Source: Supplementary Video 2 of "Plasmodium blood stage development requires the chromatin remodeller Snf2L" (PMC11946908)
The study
The authors ask what PfSnf2L, an ISWI-related ATPase, does in Plasmodium falciparum blood stages. In a 3D7-derived line expressing DiCre recombinase, the tagged gene (PfSnf2L-HA) is flanked by loxP sites, so a 4 h pulse of 100 nM rapamycin excises it. Treated parasites are called iKO, DMSO-treated controls noKO.

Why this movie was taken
It belongs to the egress assay, in which Percoll-purified mature schizonts (the multinucleate stage inside a red blood cell) are filmed as they release merozoites, the daughter parasites. This is one iKO schizont; Supplementary Video 1 is the noKO counterpart. In the egress analysis knockout was induced at 0 h post-invasion; the caption does not repeat this. Single greyscale panel, with no fluorescent marker described; the optical contrast method is not stated. The printed clock runs from 00:00 to 06:40, probably min:s, which would be about 2 s per frame over 201 frames. No scale bar.

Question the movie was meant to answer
How does an infected red blood cell carrying an iKO schizont behave over time, and where do any merozoites go?

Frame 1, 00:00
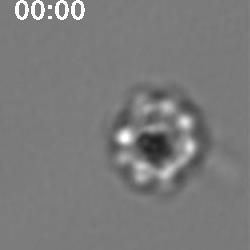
A single red blood cell encloses an iKO schizont, in which one parasite has multiplied its nuclei and would normally bud into some 16 to 32 merozoites. Two membranes hold them in: the parasitophorous vacuole membrane and, outside it, the host membrane with its spectrin skeleton. In normal *P. falciparum*, cGMP-dependent kinase PKG and calcium signals trigger discharge of the protease SUB1 into the vacuole. The vacuole membrane then breaks, SERA6 cuts spectrin in the host skeleton, and the host membrane ruptures within minutes, scattering merozoites ready to invade [PMC10325081]. PfSnf2L, as an ISWI-related remodeller, probably acts upstream by positioning nucleosomes so that stage-specific genes are transcribed on time. The experiment therefore asks whether a parasite that developed without it can still make separate merozoites and release them.

At the start the infected cell is still closed: its outline is continuous and roughly round. Only a faint, elongated structure lies outside it, too weak to read as a merozoite. Refractile lobes crowd around a dark core, most likely haemozoin in the digestive vacuole, the pigment left from haemoglobin digestion. This arrangement fits a late schizont, but without a membrane marker the lobes cannot be confirmed as fully separated merozoites, nor the vacuole membrane as intact.

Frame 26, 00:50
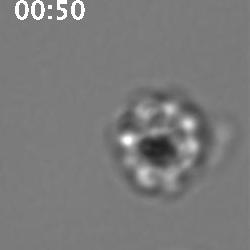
The schizont stays enclosed, with no sign of rupture over these 50 seconds. The lobes keep their neighbours around the haemozoin, so whatever holds them, membrane or incomplete division, still prevents free mixing. Inside, the band along one side of the pigment gradually gives way to more distinct lobes, and the pigment mass changes from angular to a broader oval. The host cell's slightly angular edge on that side also becomes rounder. In normal schizonts, rounding and clearer merozoite outlines can precede egress, but here the change is small, and a slight tilt or focus shift could explain it equally well.

The faint elongated structure outside the cell repeatedly swings between pointing outward and lying along the host surface, probably thermal motion of a loosely tethered membrane strand or debris. Its weak contrast and elongated form argue against a released merozoite, though an out-of-focus one cannot be excluded.

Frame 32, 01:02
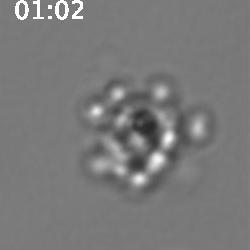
The infected cell ruptures, so this iKO schizont can reach at least the start of egress. The enclosed parasites hold almost the same arrangement until 00:58. By 01:00 the pigment mass stretches and the lobes beside it shift toward a slightly bulging host edge, perhaps as the confining membranes begin to give. Two seconds later the smooth host outline is gone and about five compact refractile bodies, probably merozoites, sit at or beyond the former boundary on several sides. The rest remain crowded around a displaced, reshaped haemozoin mass.

Such an abrupt change fits mechanical failure of a host membrane already weakened by proteolysis. In other work rupture starts at one site and the membrane then turns elastically inside out and falls apart [PMC4608996], but that inversion is not resolved here. The outlying bodies are probably separate merozoites, although thin bridges would be invisible. The remaining cluster may be late to disperse, tethered by membrane, or incompletely segmented.

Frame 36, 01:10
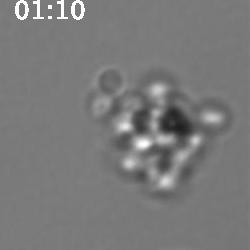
Rupture has freed the iKO parasites to move past one another, but over these eight seconds they loosen without scattering. The ground they cover is only about 40% larger than before rupture, whereas in the noKO counterpart it grows about two and a half times over the same time. Before rupture the lobes kept their neighbours for nearly a minute. Now the arrangement changes every two seconds, with rows of refractile bodies lining up and breaking apart again, as expected once the confining membranes yield. Stored membrane tension and Brownian motion probably drive this: in *P. falciparum* the burst of movement when the vacuole breaks persists without the motor protein GAP45 [PMC6030552].

Most bodies still surround the haemozoin, whose residual body seems to remain within the cluster. Adhesion, membrane remnants or incomplete segmentation could each hold them. A pale, thin-rimmed disc becomes clear at the cluster's edge by 01:08. It is most likely a merozoite already at another height, because noKO merozoites take the same form within seconds of release. A very faint blur drifts away on another side, from about where the strand outside the host had been swinging, and is probably that strand shed at rupture.

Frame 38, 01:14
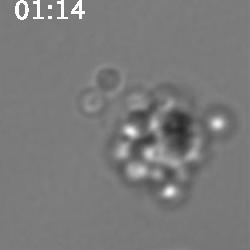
The iKO parasites keep loosening, and at least one body now looks like a separate merozoite. On the side nearest the haemozoin, the outlying refractile body changes from elongated to compact, as an ovoid merozoite would when it tumbles. Clear medium now lies between it and the cluster. This weakens incomplete division as an explanation for that body, though a thin tether would be invisible here. It moves outward, then slightly back, which fits Brownian motion better than a sustained push.

On the opposite side, a smaller ringed body also moves away from the cluster, staying beside the pale disc. The disc keeps its smooth rim and dark interior and hardly moves. Merozoites in the noKO counterpart look like this once they come to rest, so one iKO merozoite has probably already reached the glass.

Most parasites still crowd around the haemozoin. The pigment rounds up, then broadens and blurs, probably as the residual body turns or leaves focus. Dispersal therefore remains partial 12 seconds after rupture, with remnants, adhesion or unfinished segmentation still possible causes.

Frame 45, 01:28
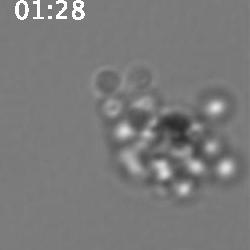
The iKO parasites keep separating, now mainly on one flank of the haemozoin. Several compact bodies have moved apart there with clear medium between some of them, most abruptly between 01:20 and 01:24. On the opposite flank, a continuous refractile band breaks into shorter lobes, as expected if merozoites that were packed or overlapping come apart. This makes a general failure of segmentation less likely, although hidden tethers or a few undivided parasites remain possible.

The outlying body first seen alone blurs and nearly vanishes by 01:20, passes through a dark disc at 01:22, and is bright again nearby at 01:24, probably one merozoite moving through focus. The small ringed body likewise turns into a thin-rimmed disc and later a ringed body reappears beside the cluster, while a second disc emerges near another ringed body. Ring, disc and bright core are therefore best read as merozoites at different heights.

The haemozoin becomes more compact but stays with the cluster, consistent with a residual body left behind. Dispersal is still short-range 26 seconds after rupture: the group covers less than twice its original area, while noKO merozoites have by then spread to the edges of their field. Adhesion or membrane remnants probably limit it.

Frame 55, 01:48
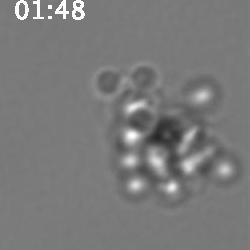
The iKO parasites go on rearranging, but the cluster does not spread, so release has largely stalled 46 seconds after rupture. On the flank away from the outlying body, the remaining band separates early into a column of compact, merozoite-like bodies, further evidence against a general segmentation failure. The outlying body drifts out until 01:34, then returns closer to the cluster, as Brownian motion or an unseen tether would allow.

That body also reveals what the pale discs are. It goes from bright core to ring, then to a smooth dark disc at 01:40, and is bright again by 01:44, so one merozoite can take all three forms as it changes height. The first pale disc keeps its smooth rim and dark interior throughout, and similar discs sharpen beside it and against the haemozoin. They are best read as merozoites that have reached the lowest level, probably the glass.

From 01:38 a rod-like body persists beside the haemozoin, and a second forms around 01:44 where two bodies had lain. They could be side-on or overlapping merozoites, or membrane folds. The pigment becomes rounder but stays within the cluster.

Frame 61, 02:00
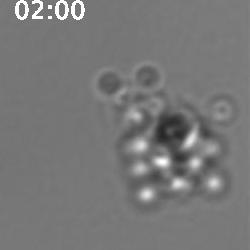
The iKO parasites remain loosely clustered almost a minute after rupture, and one ambiguous structure resolves into separate bodies. The outer of the two rods breaks into a bright and a faint part, briefly recombines, and by 02:00 lies as two compact bodies, so it was probably overlapping merozoites rather than a membrane fold. The rod beside the haemozoin persists, changing only in width and brightness, and could be a side-on merozoite or membrane.

Between 01:58 and 02:00 the column of merozoite-like bodies shifts in the same direction while the haemozoin moves little. Such collective movement suggests adhesion or shared membrane remnants, though local flow could also cause it. The outlying body drifts around the cluster and ends as a faint ring, still close by.

The disc against the haemozoin is lost behind a diffuse bright body from 01:58. A neighbouring merozoite sliding over it would explain this, although the disc may itself have changed height. The outer two discs persist, as settled merozoites would.

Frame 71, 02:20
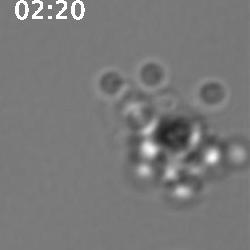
The iKO parasites continue to separate slowly, and another comes to rest beyond the cluster. The outlying body shows a bright core at 02:04, fades to a ring by 02:06, and from 02:12 is a smooth, dark-centred disc that then holds almost still, matching the two at the opposite edge. This is the sequence expected of a merozoite sinking through focus. The loss of wandering suggests all three have settled or stuck to the glass, although focal height is not measured. The disc against the haemozoin is back in its old place by 02:04, so that merozoite was probably only covered.

A second body on the haemozoin's flank moves out, returns, and by 02:14 lies farther from the main group. At 02:20 it is at the edge of the field, so a departure on this side could be missed. Most others stay clustered, with the lower end of the column drawing closer to the haemozoin, so weak adhesion or membrane remnants still seem likely.

The rod beside the pigment thins to an arc following its edge at 02:14, and another rod lies opposite by 02:20. Membrane around the residual body would fit, as would side-on merozoites.

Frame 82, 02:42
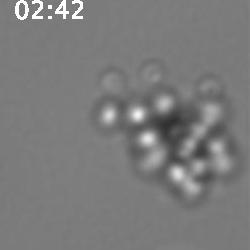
The iKO parasites exchange places without spreading further, and the best count so far suggests that much of the schizont has divided. A body that had strayed drifts back by 02:32, then from 02:34 lies against the nearest settled disc. On the opposite flank, a ringed body appears beside the cluster by 02:38. Such two-way movement fits Brownian motion with weak adhesion or tethers, rather than active dispersal.

At 02:42 the focus jumps, so that moment's changes are optical: all three discs turn into faint bright-centred rings in place, the ringed body becomes a compact bright one, and the haemozoin blurs without dispersing. The jump is useful, because it shows disc, ring and bright body to be an ordered series of heights. The discs share one extreme, as merozoites resting on the glass should, and the ringed body floats a little above it.

At this focus, roughly a dozen other merozoite-like bodies are visible, near the low end of a normal brood when the discs are included. The rod beside the haemozoin now looks beaded, favouring lined-up merozoites over membrane, although incomplete separation there remains possible.

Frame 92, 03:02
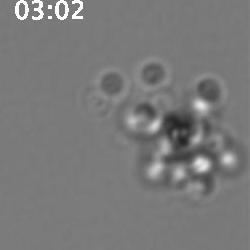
The iKO parasites stay together two minutes after rupture, with mobile ones turning around neighbours that seem to have settled. On the haemozoin's flank, the disc that has come and went under its neighbours shows clearly again as a fourth settled merozoite. A bright body rides its outer edge until 02:52, a crescent forms beneath it by 02:56, and this resolves into two lobes by 03:02, so probably two merozoites are sliding around a third. Another body circles the disc opposite without leaving it. Movement along a neighbour's surface fits weak adhesion plus Brownian motion better than a fixed bridge from unfinished division. The outlying body on the other flank keeps passing between ring and disc, touching the disc form at 03:00, so it hovers close to the glass without yet staying there.

The haemozoin, back in focus, is compact and holds its place, as expected of a residual body. A smooth arc now follows its edge where the beaded rod lay; this weakens my lined-up merozoite reading and makes residual-body membrane or a side-on merozoite plausible again.

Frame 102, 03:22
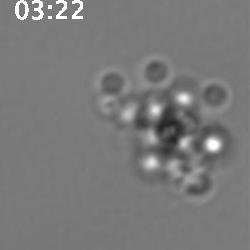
The iKO parasites keep swapping partners without dispersing, which makes their contacts look weak and reversible. The body that circled the settled disc opposite moves below it, returns to its inner side by 03:16, and by 03:22 has left it for the edge of the haemozoin. My last note saw it circle without leaving; its departure argues against a fixed bridge between those two. The outlying merozoite brightens from a dim disc to a ringed body and drifts inward, again as Brownian motion would allow.

The fourth disc loses its smooth outline by 03:18 as bright bodies move across it, and at 03:22 a dark patch still lies between two of them. That merozoite has therefore more likely been covered by neighbours than moved. The arc beside the haemozoin breaks into short pieces from 03:12, with a compact body near its lower end by 03:22. This swings the reading back toward merozoites, though membrane turning out of focus remains possible. The haemozoin shifts slightly and rounds up, staying within the cluster as a residual body would.

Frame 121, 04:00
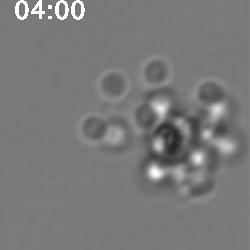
The iKO parasites are settling one by one while staying near each other, so three minutes after rupture the cluster is coming apart slowly rather than scattering. The outlying merozoite drifts away as a faint ring, returns beneath the nearest settled disc at 03:40, and by 03:48 is itself a dark-centred disc that then hardly moves. This repeats the earlier ring-to-disc change. The disc on the haemozoin's flank is uncovered again from about 03:26, in the same place as before, so that merozoite had stayed put beneath its neighbours. Another works loose from that flank, wanders outward and by 04:00 lies against the newly settled one.

On the opposite side, a bright body touches its disc, leaves and returns, as weak, reversible adhesion would allow. That disc shifts slightly too, so it is not rigidly fixed to glass. Roughly fifteen bodies are now distinguishable, arguing against wholesale failure of division.

The haemozoin looks more sharply oval and stays with the cluster. A pale arc hugs it again, leaving merozoite or residual-body membrane unresolved.

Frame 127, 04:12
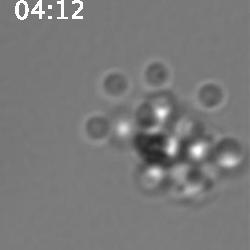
The residual body now turns and shifts within the cluster, showing that it is not firmly anchored. Its haemozoin stays oval until 04:04, becomes angular by 04:08, and by 04:12 is a broader block displaced by about one merozoite's width toward the settled merozoites. Their appearance barely changes, so a general focus shift is unlikely. Thermal motion or tugging from attached neighbours would fit, with no need for the crystals to disperse.

The arc hugging the pigment shortens to a compact body at 04:06, then rods lie there from 04:08. An elongated merozoite tumbling end-on would explain this, although folded membrane remains possible.

Contacts elsewhere keep reversing. The bright body leaves the disc on the opposite flank, drifts outward as a faint ring and is lost after 04:06. A dark disc beside the outermost bright body at 04:12 could be its return. The merozoite near the newest settled disc swings away, comes back, and separates again. Weak adhesion with Brownian motion still fits best.

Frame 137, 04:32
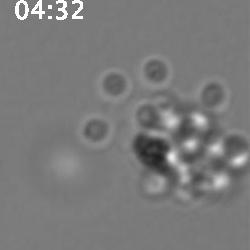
One iKO merozoite now seems to escape the cluster, which shows that the contacts holding it were breakable. It leaves its settled neighbour by 04:16, lies farther out at 04:18 and is back against that neighbour at 04:22. By 04:24 what is probably the same body is well outside as a soft bright spot, and it broadens and dims step by step to 04:32. The neighbour stays sharp, so the merozoite has most likely risen away from the settled layer rather than disintegrated. The reversal before it leaves fits weak adhesion and Brownian motion.

On the opposite flank, the parasites loosen and reach slightly farther from the haemozoin, up to the edge of the field. The crowded band there resolves into compact bodies with gaps by 04:32, further support for completed division. A bright body keeps its place against the pigment for most of the interval, while the pigment changes from block to round to tilted oval, as a turning residual body would.

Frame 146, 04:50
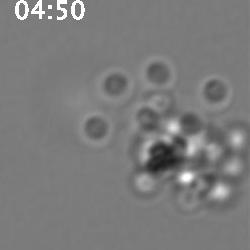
Another iKO merozoite appears to settle within the cluster, while the one that escaped seems to drift back over it. A bright body on the flank facing the settled merozoites dims and elongates until 04:40, and from about 04:42 a dark-centred disc holds its place. This repeats the earlier change, although the crowding makes its identity probable rather than certain. The four outer settled merozoites barely move, so a focus change is unlikely to explain it.

On the far flank, an elongated band at 04:38 resolves by 04:50 into spaced, compact bodies, as expected of divided merozoites held by weak contacts. They lie near the field's edge, so any that leave could be missed.

The escaped merozoite's blur leaves its outer position after 04:32. A similar soft blur lies at the cluster's margin at 04:34, shows again between the settled merozoites and the pigment at 04:46, and is outside once more at 04:50 as a wide haze. One merozoite hovering well above the others would explain all of these, though it is hidden for seconds at a time.

The haemozoin goes from tilted oval to round, then tilts the other way by 04:50 and shifts slightly inward, consistent with a loosely held, turning residual body. A bright arc now hugs its outer side, possibly membrane or a merozoite.

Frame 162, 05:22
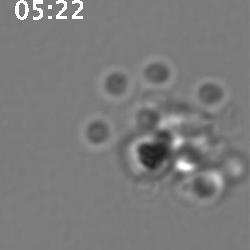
One free iKO merozoite now probably leaves the neighbourhood altogether, while the others keep trading contacts. The haze beyond the settled merozoites can be followed with one brief fading. It strengthens into a smaller blur by 05:06, drifts outward from 05:10, sharpens to a bright spot at the field's edge by 05:18 and is crossing it as a dark rim at 05:20. A merozoite sinking back toward the settled layer as it diffuses would change in this order, and it is plausibly the one that escaped earlier.

On the far flank, a bright body fades to a ring by 05:12, touches the nearest settled merozoite at 05:16 and is lost from there by 05:22, another brief, reversible contact. My last note called the newest inner disc settled too soon: it fades from 05:14 and is gone by 05:22, while the older disc beside it stays. A similar dark-centred disc with a bright crescent now lies among the far-flank bodies, probably another merozoite reaching that height with a neighbour at its edge.

The haemozoin turns from block to wedge to compact mass. The arc keeps to its outer side throughout, favouring residual-body membrane or an optical halo over a passing merozoite.

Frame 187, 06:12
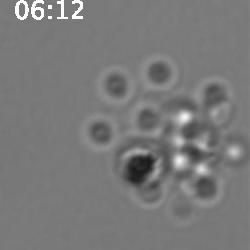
The iKO cluster stays together five minutes after rupture, while its residual body loosens from its neighbours. The haemozoin drifts away from the long-settled disc on its flank, then shifts outward between 06:04 and 06:12. Its bright crescent, until now broad on the outer side, now lies along its inner edges, inside a faint surrounding rim. Pigment turning or sliding within a membrane-bound residual body would explain this. In the noKO counterpart the settled pigment carries a thin, more even halo, so an optical halo alone fits this lopsided crescent less well.

A dark-centred disc is again visible from about 05:42 near where the newest inner one was lost, so that merozoite, or another, has probably returned to the same height. A similar disc emerges beneath the haemozoin from about 05:34. Around the far-flank disc, bright bodies change position, and by 06:12 a fainter disc lies beyond it, perhaps one of them reaching another height.

Another merozoite fades to a ring, reaches the nearest settled one by 05:56 and is beside it again at 06:12. With no clear new escapes, weak adhesion and settling probably now outweigh diffusion.

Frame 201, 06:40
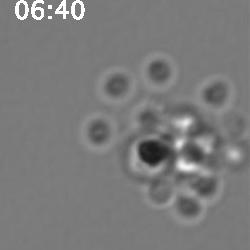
One more iKO merozoite appears to settle as the movie ends, and the group remains clustered more than five and a half minutes after rupture. The faint disc beyond the far-flank one thins to a ring, nearly vanishes by 06:22, then darkens steadily from 06:26 into a dark-centred disc. About eight such discs now surround a still-crowded core. The merozoite beside the nearest settled one leaves by 06:22 and lingers outside as a faint ring or disc, so that contact was reversible too.

The haemozoin moves inward and rounds up. Its bright arc spreads around it and ends as a broad crescent on the outer side, while the faint rim shifts less, supporting pigment sliding within a membrane-bound residual body.

This iKO schizont therefore ruptured abruptly and released separable merozoites, though most stayed nearby. The noKO counterpart, filmed for the same time, spread its merozoites across and beyond its field within about half a minute of rupture, leaving settled ones scattered. The difference is clear between these two cells, but two cells cannot show that PfSnf2L loss caused it. Invasion was not tested, as no other red cells are in view.

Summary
In normal *P. falciparum*, PKG and calcium signalling release SUB1, the vacuole and then the host membrane break, and merozoites scatter. PfSnf2L probably acts upstream, through timely transcription. This iKO schizont stayed closed around its haemozoin from 00:00 to 00:58. The pigment stretched and the host edge bulged slightly at 01:00, and the outline was lost by 01:02, consistent with a sudden failure of a weakened membrane. The parasites then loosened rather than scattered: 26 seconds after rupture they covered less than twice the original area, and about twice at the end. Bands and rods resolved into compact bodies, with about a dozen besides three settled discs at 02:42 and roughly fifteen in all by 04:00, so much of the schizont had divided. Contacts formed and broke repeatedly, as weak adhesion with Brownian motion would allow. Several merozoites passed from bright body to ring to dark-centred disc and then hardly moved, probably resting on the glass. One left around 04:24, seems to have hovered above the cluster, and probably crossed the field's edge at 05:16 to 05:20. By 06:40 about eight discs surrounded a crowded core and the residual body.

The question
The movie answers this largely for this one cell. The infected cell stays closed for about a minute and ruptures within seconds (00:58 to 01:02). Most merozoites remain close: they are short-range at 01:28, still grouped at 02:42, and at 06:40 ring a cluster around the haemozoin. At least one probably drifts away (04:24, then out at 05:20), though it is hidden for seconds on the way. The noKO counterpart also ruptures abruptly, but spreads to the edges of its field within about half a minute. So this iKO cell breaks open yet disperses poorly by comparison. Fates in the crowded core and beyond the near field edge are lost, membranes are unmarked, and one cell of each kind cannot attribute the difference to PfSnf2L loss.

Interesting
First, rupture and dispersal come apart here. Released merozoites slide around, leave and rejoin neighbours for over five minutes. Weak surface adhesion or membrane remnants could hold them after division; I am fairly sure the contacts reverse, unsure of the cause. Loss of the phospholipase LCAT likewise leaves clumped merozoites after apparently normal rupture, and shaking restores replication [PMC10325081]. Tracking spread in many iKO and noKO schizonts, still and shaken, with labelled vacuole, host and merozoite membranes, would separate these.

Second, merozoites stop one by one as similar discs (02:12, 03:48, 06:26). NoKO merozoites do the same, so settling itself is not peculiar to the knockout. They could be sedimenting passively or attaching through secreted adhesins. Settling is likely, attachment uncertain. Focal stacks, passivated glass and a marker of microneme secretion such as surface AMA1 would test this.

Third, the haemozoin turns, and its bright crescent changes sides while a faint outer rim shifts less (06:12 to 06:40). The crystals may slide within a membrane-bound residual body that outlasts rupture. The noKO pigment keeps a thinner, more even halo, which makes a purely optical crescent less likely. I am moderately sure of the relative motion, less sure of the membrane. A membrane dye imaged in three dimensions would decide.

